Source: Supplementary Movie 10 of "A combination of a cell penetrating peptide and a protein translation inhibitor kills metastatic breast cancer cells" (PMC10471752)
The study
The authors work with NAF-1 44-67, a cell-penetrating peptide derived from the human mitochondrial/ER membrane protein NAF-1 (CISD2). They compare how cultured human breast cell lines respond to the peptide, to the protein synthesis inhibitor cycloheximide (CHX), or to both together.

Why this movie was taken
It is the peptide-only condition for MDA-MB-231, a human metastatic triple-negative breast cancer line; companion movies show the same line with CHX alone and with peptide plus CHX. Cells were grown for three days, then imaged live at 37 °C and 5% CO2 on a BioTek Lionheart FX with 15 µM peptide and propidium iodide (PI) in the medium. Grey is the transmitted-light (phase contrast) image; red is taken to be the PI signal, as no colour key is given. PI is a dye normally kept out by an intact plasma membrane and is used here to measure cell death. Single panel. The printed clock, read as h:mm:ss, runs from 0:00:00 to 13:34:00; the frame interval is not stated. Scale bar 100 µm.

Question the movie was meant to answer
Do the cells' appearance and PI signal change over time in the presence of the peptide, and if so when and in which cells?

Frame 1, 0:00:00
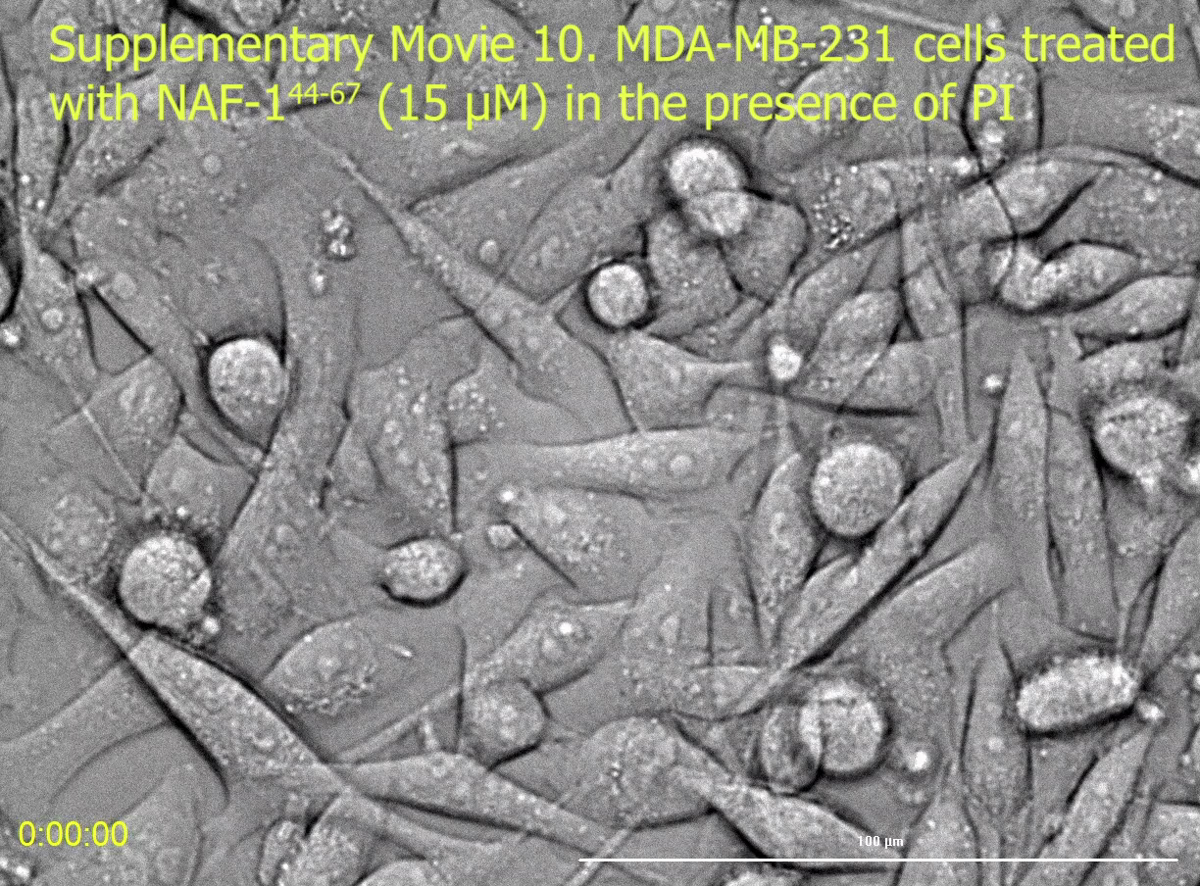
MDA-MB-231 cells are metastatic breast cancer cells with a mesenchymal, migratory character: they crawl on actin-driven protrusions, hold only loosely to their neighbours and divide often. Their parent protein of interest, NAF-1, is an iron-sulphur protein of the outer mitochondrial and ER membranes, linked in other work to iron, redox and calcium balance and to survival. The peptide, a fragment of it, can enter cells, and the experiment asks whether it harms them. PI reports one step of that harm: it brightens on binding nucleic acid, which it reaches only once the plasma membrane has become permeable. It therefore marks loss of membrane integrity, often a late event, and not the damage that precedes it.

At the clock's start the population looks largely healthy. Most cells are spread and spindle-shaped, with long tapering processes, smooth outlines and nuclei containing visible nucleoli; no PI signal is evident, so membranes are still excluding the dye. Several cells are rounded and phase-bright. Some are probably in mitosis, as expected in a growing culture, but others could be weakly attached or already stressed; one frame cannot separate these. Granules in some cells are probably vesicles or lipid droplets. These features are the baseline, not evidence of a peptide effect.

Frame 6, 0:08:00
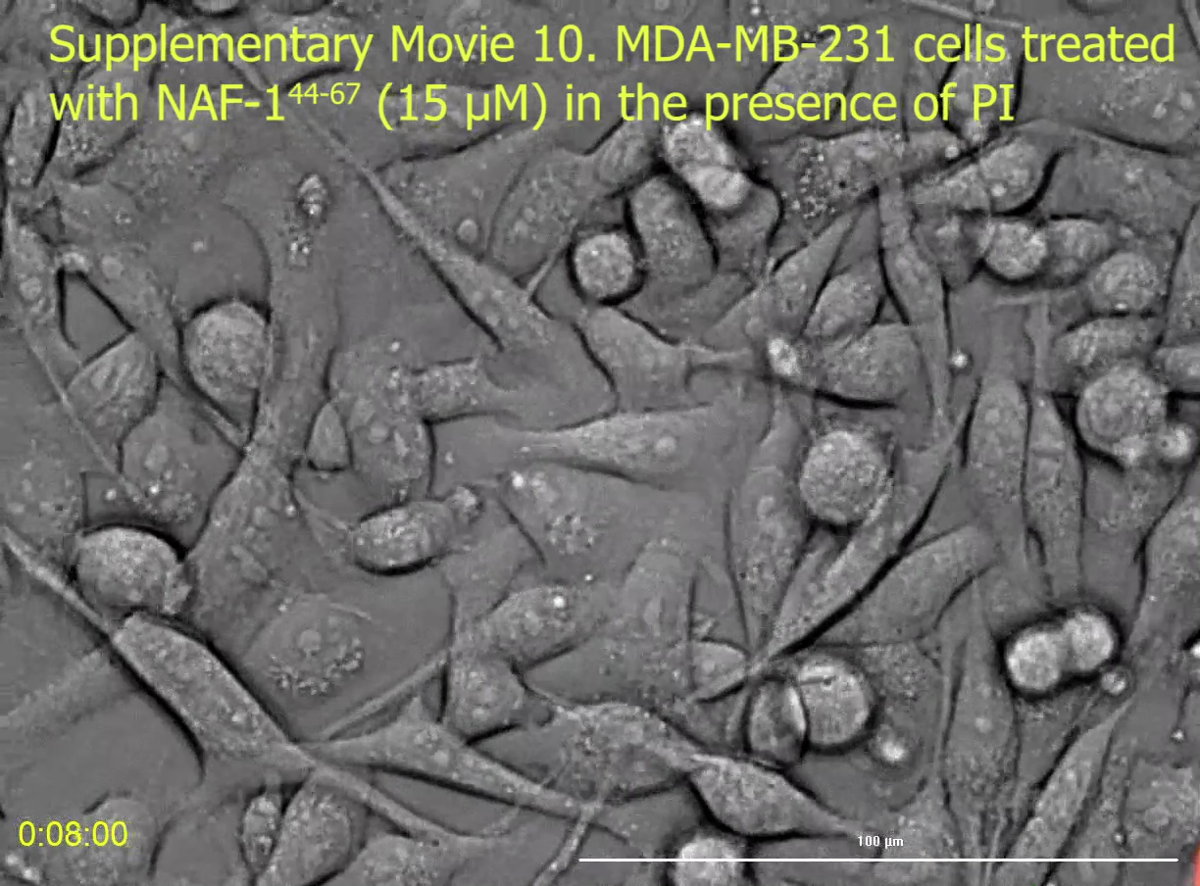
One of the phase-bright cells answers part of the earlier uncertainty: it was dividing. The elongated cell among the spindle-shaped cells, probably in anaphase at the start, is indented at its middle by 2 minutes, is clearly dumbbell-shaped by 4, and by 8 is two rounded daughters still touching. That speed fits cytokinesis, in which an actomyosin ring at the cell's equator tightens and draws the membrane inward. At this early stage, then, the peptide has not stopped this cell from completing furrowing; full separation is not yet shown.

Other cells remain motile. A small oval cell lengthens, and two rounded cells on the opposite side of the field become broader and less refractile, probably starting to spread, though focus may contribute.

Interior cells still exclude PI. A trace of signal at the field's very edge may be a permeable cell brought into view by the slight field drift, so its time of death is unknown.

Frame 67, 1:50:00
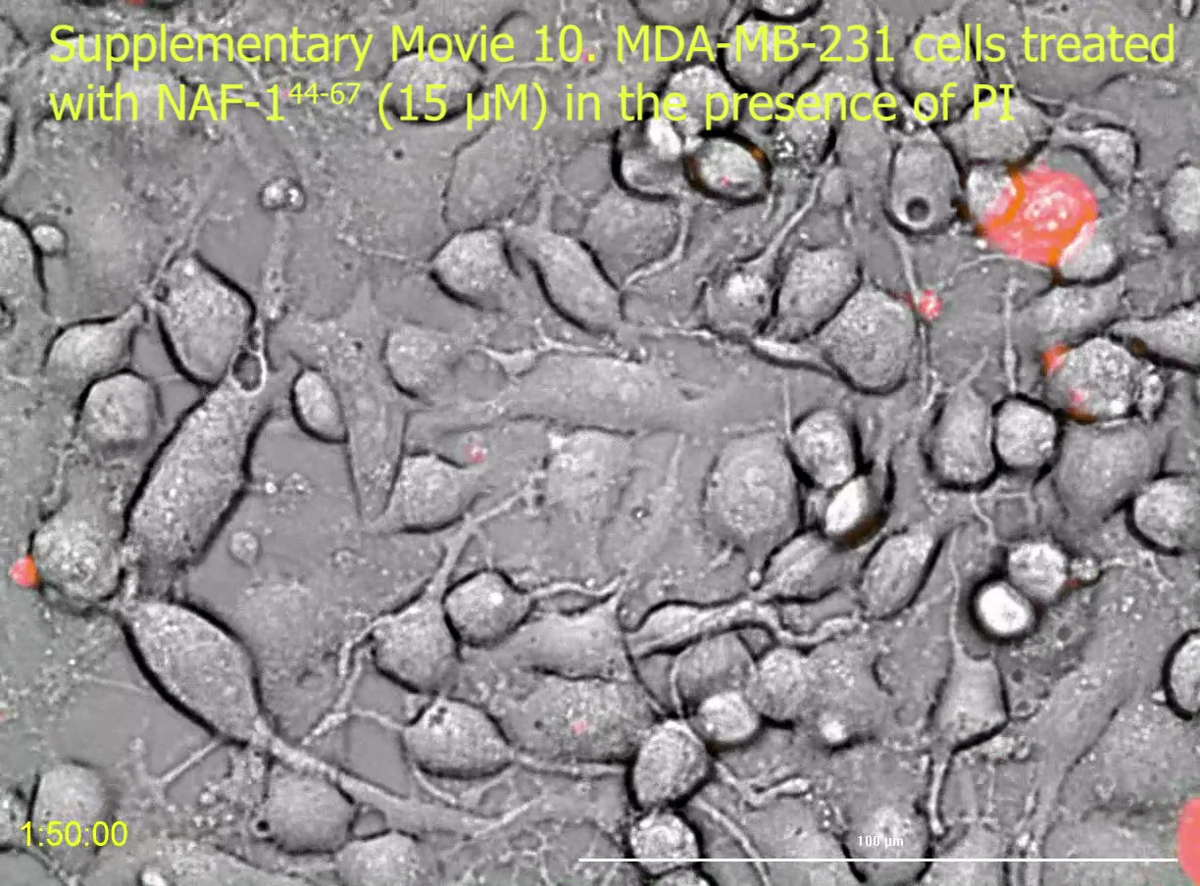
Within about two hours the population has shifted from spreading to retraction, and membrane failure follows in very few cells. Already by 0:18 many spindle-shaped cells have drawn in their edges. They go on to become compact, thick bodies tethered by thin, sometimes beaded processes, which fits continued contraction while adhesions weaken or the cytoskeleton collapses. Peptide stress is the likely cause: in companion movies, untreated cells and cells given CHX alone do not contract together like this and stay almost free of PI for about 20 hours.

The two daughters seen dividing remain round and bright, so they have not respread. In one cell several small vacuoles merge into a single large one by about 1:44. Another, already blistered at the start, stays ragged at its border.

PI enters a contracted cell near the vacuolated one: faint at 1:32, it stains the body strongly within about six minutes, and the cell is broad and flat by 1:50. Such rapid filling with apparent swelling suggests lytic rupture. Smaller PI-positive spots may be fragments or local leaks. Most cells still exclude PI, so shape change precedes permeabilisation.

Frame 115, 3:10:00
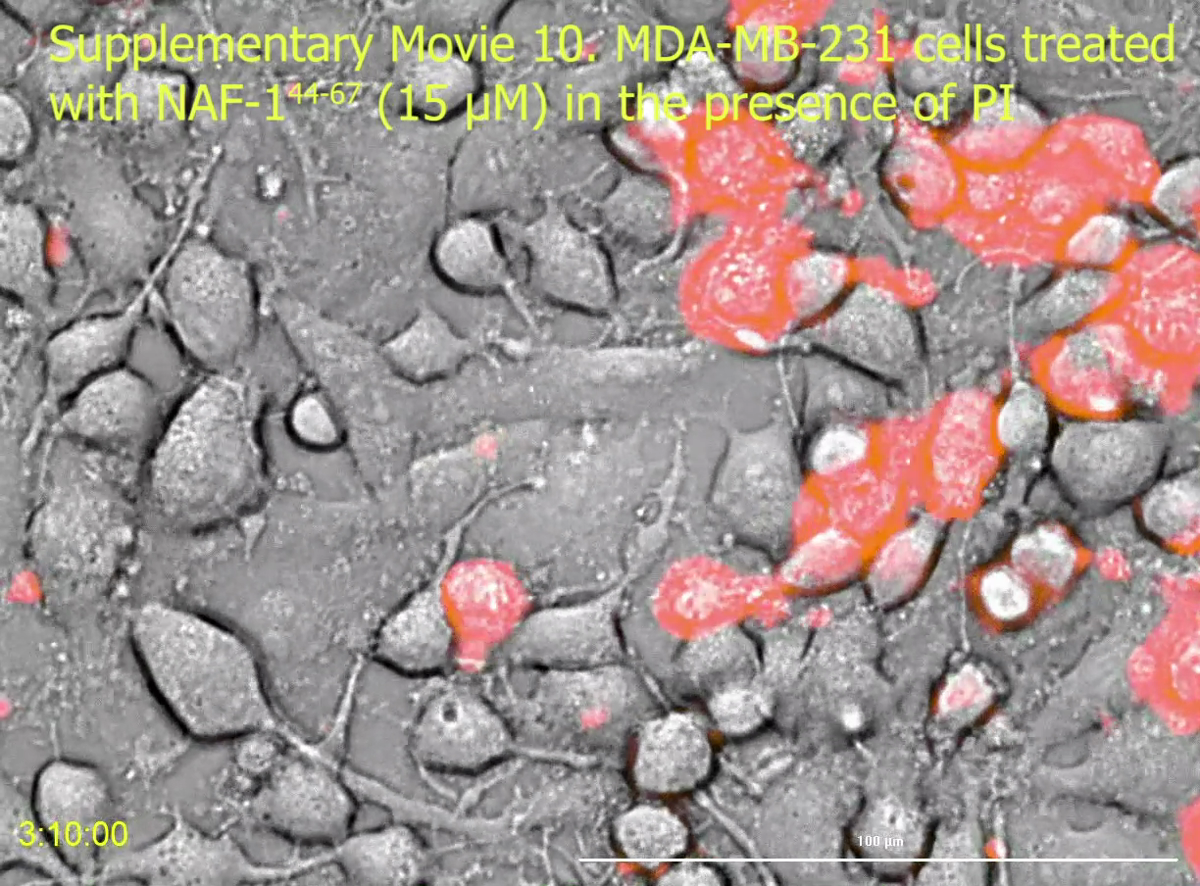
Membrane failure is now spreading through the population, but unevenly: most newly permeable cells adjoin others already filled with PI, while many contracted cells on the opposite side of the field still exclude it. Such clustering could reflect a death signal passed between neighbours, as in ferroptosis in other systems [PMC11639682], or simply local differences in density or peptide exposure; spillover from very bright cells may also tint some borders. At least one failure is isolated, however.

The final step is fast in two touching pairs, one at the cluster's edge and one left of it, away from other filled cells. In each, one member goes from essentially PI-negative at 2:56 to filled by 3:10, while its partner still excludes the dye. The vacuolated cell takes up PI more gradually, from a faint edge at 2:42. PI fills whole bodies, probably by binding cytoplasmic RNA as well as nuclear DNA, and the broadened outlines again suggest lytic death. A spindle-shaped cell instead crumples as PI enters, between 2:16 and 2:42, so not every cell ends by swelling.

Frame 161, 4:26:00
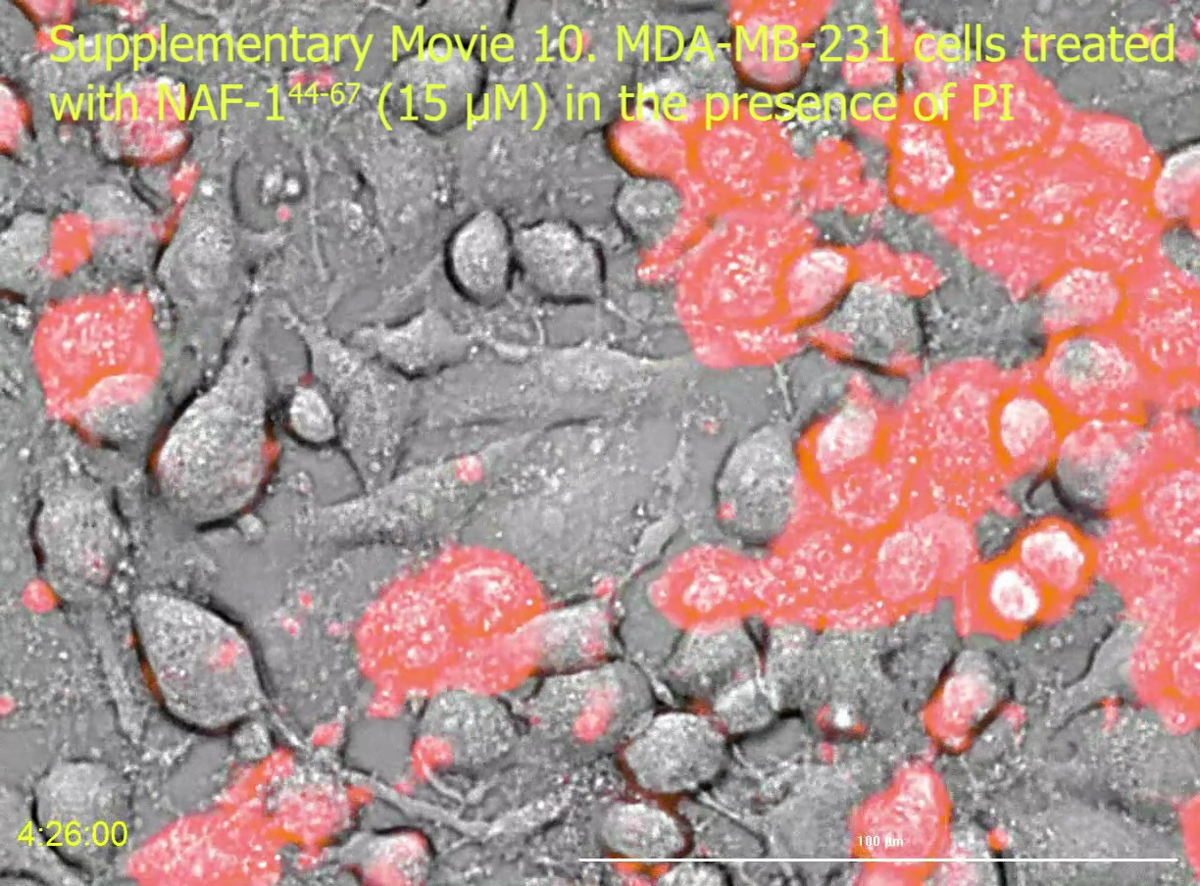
Membrane failure has now reached parts of the population that were intact at 3:10, while the original cluster grows into an almost continuous sheet of permeable cells. On the opposite side, one contracted cell shows at most a trace of PI at 3:34 but is filled and broadened by 3:48, and a group near the field's lower edge fills between 3:48 and 4:00. These separate starts weaken the idea that death must pass from a PI-positive neighbour, though a diffusible signal remains possible.

The two surviving partners diverge. The left one keeps out dye, apart from its shared border, for about an hour after its neighbour fills, then floods between 4:08 and 4:10 and flattens by 4:20; its membrane probably ruptured once repair and ion control failed. The right one gains signal from about 3:24 yet stays a compact, refractile dome. The daughters of the early division also become partly PI-marked while compact, so they have not respread or escaped. Swollen dead cells spread over neighbours, so some of this signal may be overlap.

Another contracted cell below the left pair loses its phase halo and flattens near 3:56 without PI, so flattening alone does not prove rupture. Several central flat and contracted cells still exclude the dye.

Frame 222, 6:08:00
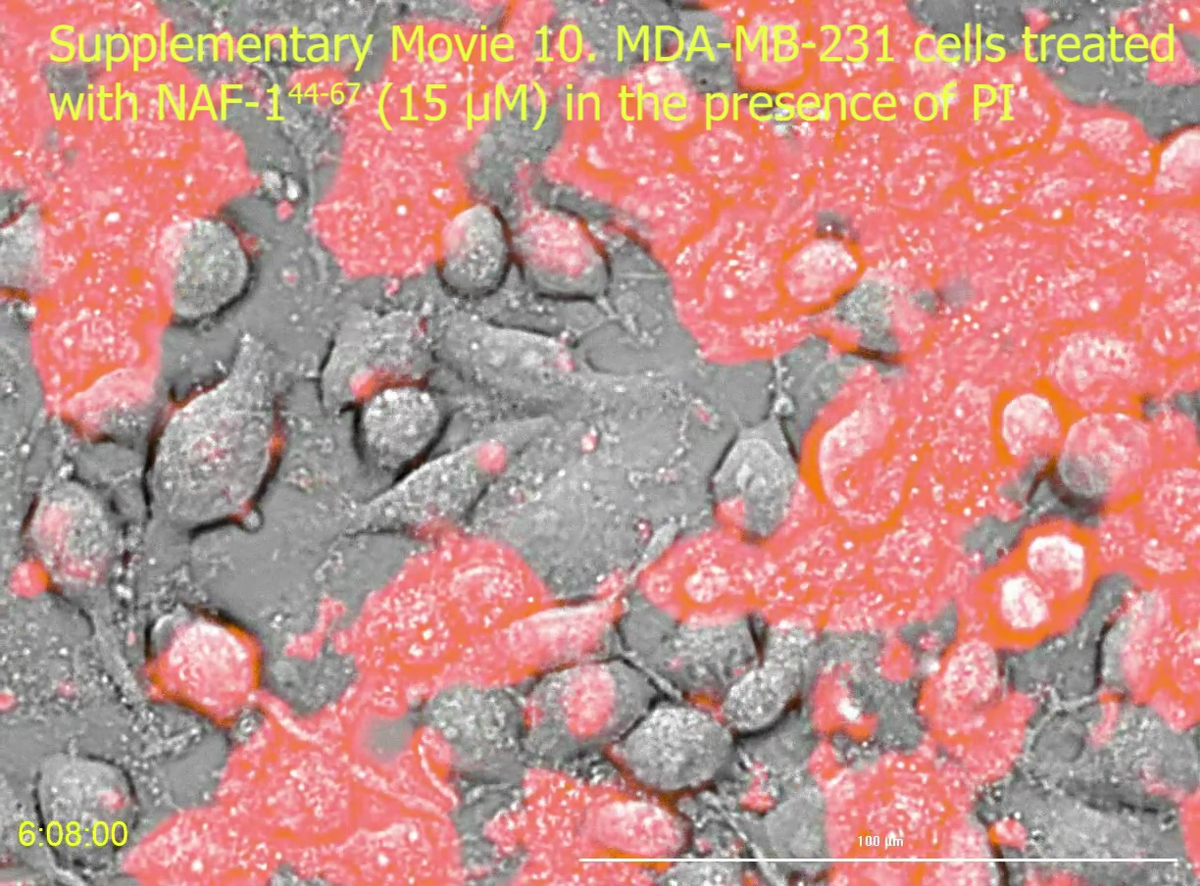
Contraction and membrane rupture are proving to be separable stages. Cells that stayed flat until now are still entering the first: a flattened cell beside the newly permeable patch rounds up by 5:16, and a central spindle-shaped cell does so by 5:34. Neither has clearly filled with PI by 6:08, and signal along the first cell's border may be overlap from its dead neighbour. Several cells contracted since before 4:26 still exclude the dye too, so a retracted cell can probably keep its membrane barrier for hours.

Rupture itself varies. In the patch's upper part, cells fill together between 4:26 and 4:42. Nearby, a compact body filled by 5:00 broadens into a sheet by 5:16, fitting osmotic swelling after the membrane fails. By contrast, a tethered contracted cell gains PI gradually from about 4:42 and ends smaller and rounder, suggesting slow leakage without lytic spreading.

Permeable cells now dominate much of the field, leaving a central group still intact.

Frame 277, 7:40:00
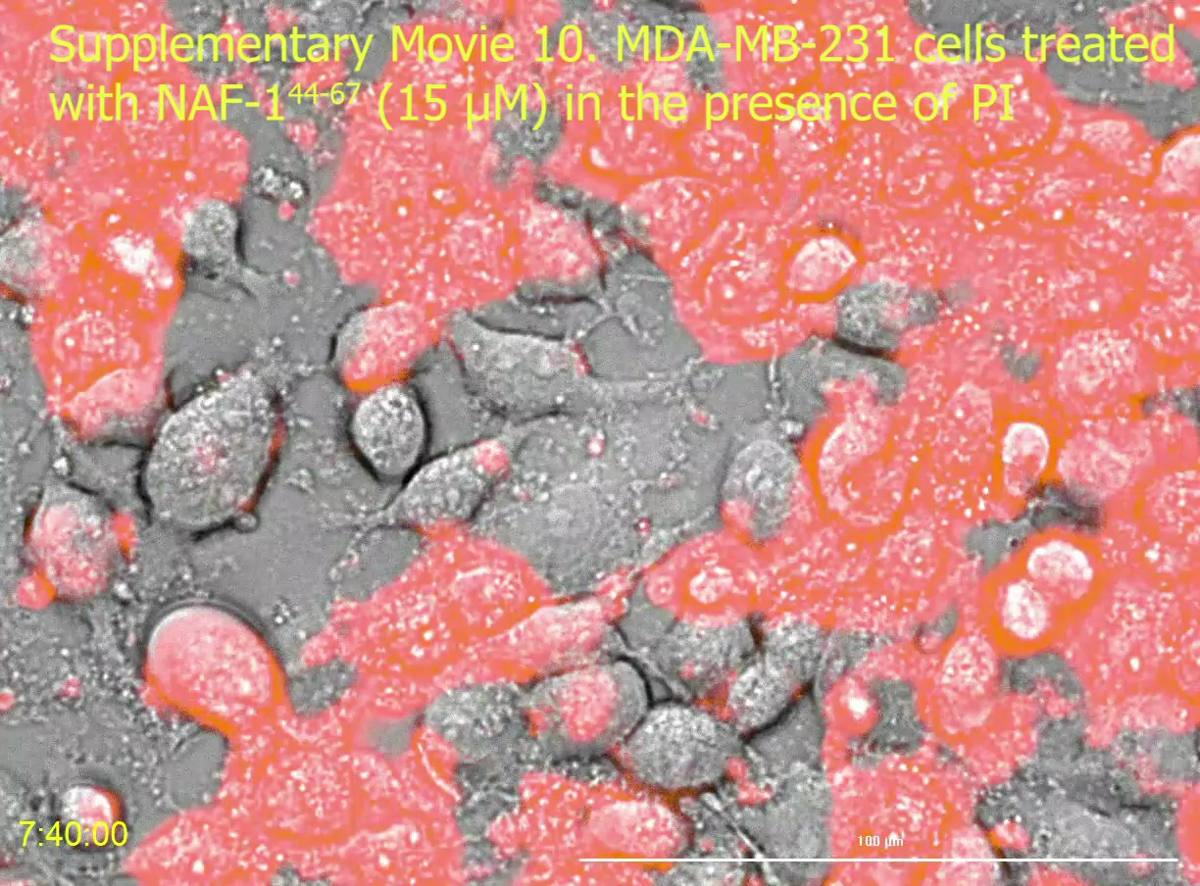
Few cells are newly breached at first: PI-covered area stays near 43–44% of the field until 7:00, then climbs to about 48%. Cells now change by visibly different routes. The rounded cell beside the upper-left dead patch shrinks between 6:30 and 6:38 into a small, refractile, irregular body with a thin-walled blister, without filling with PI. This resembles apoptotic blebbing, but it does not break up: from about 7:12 it puts out ruffled, then flat sheets, and by 7:36 its body is less refractile. It is probably contracting and re-adhering behind an intact membrane. Another contracted cell, at the lower left, condenses into a small body that is PI-positive by 7:10.

Others still rupture by swelling. A contracted cell excludes dye at 6:52, then is filled and broadened by 7:10. The upper of two touching central cells compacts first and gains PI mainly by 7:24, though some signal may be overlap; its partner stays intact.

The tethered cell I described as leaking without lytic spreading now balloons: a smooth, dye-poor bleb grows and persists to 7:36, and PI fills the enlarged body by 7:40. Slow leakage may therefore only delay swelling. The flat central cell still excludes PI.

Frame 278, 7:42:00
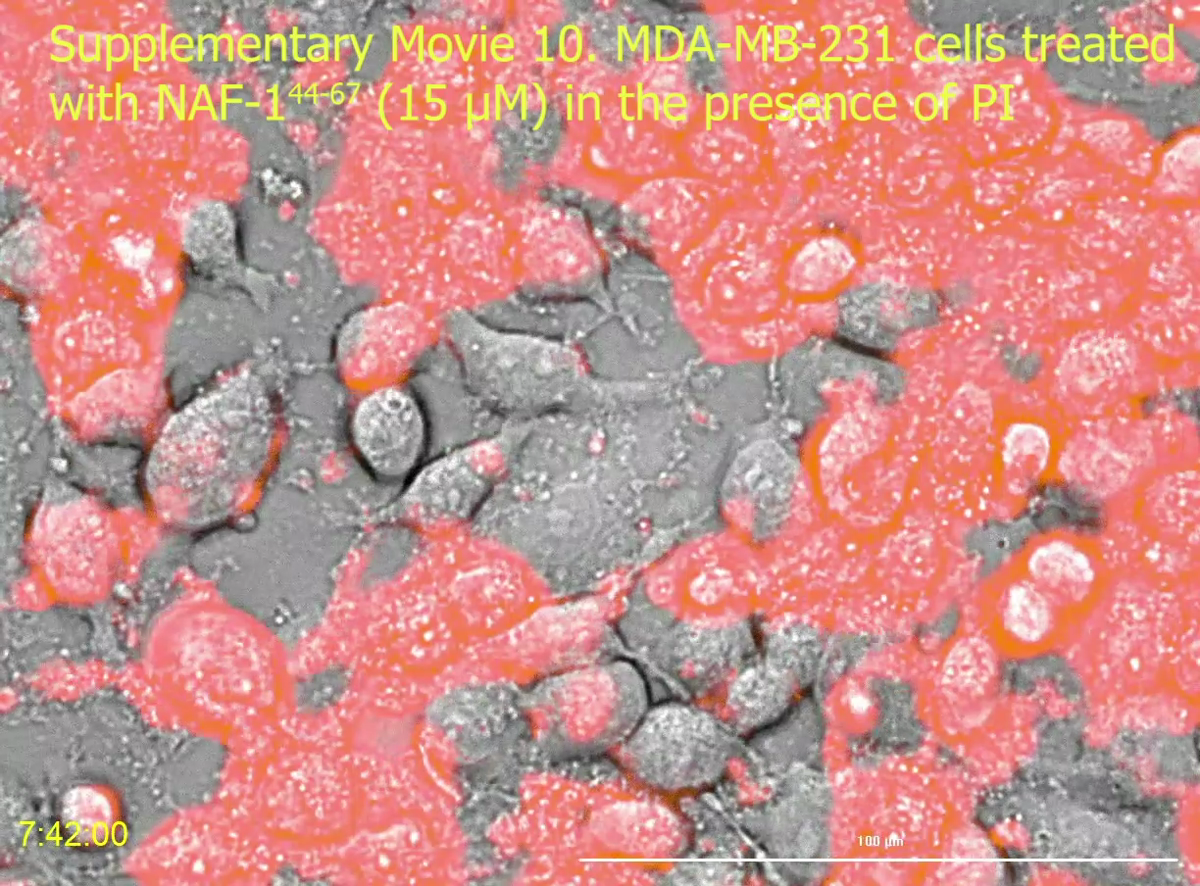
PI entry and full collapse of the cell prove to be separate steps in the ballooning cell. At 7:40 its body was already PI-positive but still a taut, smooth dome with a bright rim and strong phase halo. Two minutes later the halo is gone, the outline is slightly broader and flatter, and PI extends to its margin and into adjoining strands. Loss of phase contrast together with this outward spread suggests that the swollen membrane gave way and dense cytosol escaped, after an earlier stage that admitted the small dye. In other lytic deaths, NINJ1 can drive such late rupture [PMC10307626], but nothing here identifies the mechanism.

The new signal appears in the same two minutes almost only within about 50 µm of the burst cell: on debris strands, over the contracted cell near the left edge, and centrally and along the lower border of the large oval cell, whose shape is largely kept. That shared timing fits spilled nucleic acid binding PI on nearby surfaces, or overlap, better than several cells becoming leaky at once, although leakage is not excluded. The central flat cell and its compact neighbours show no clear change.

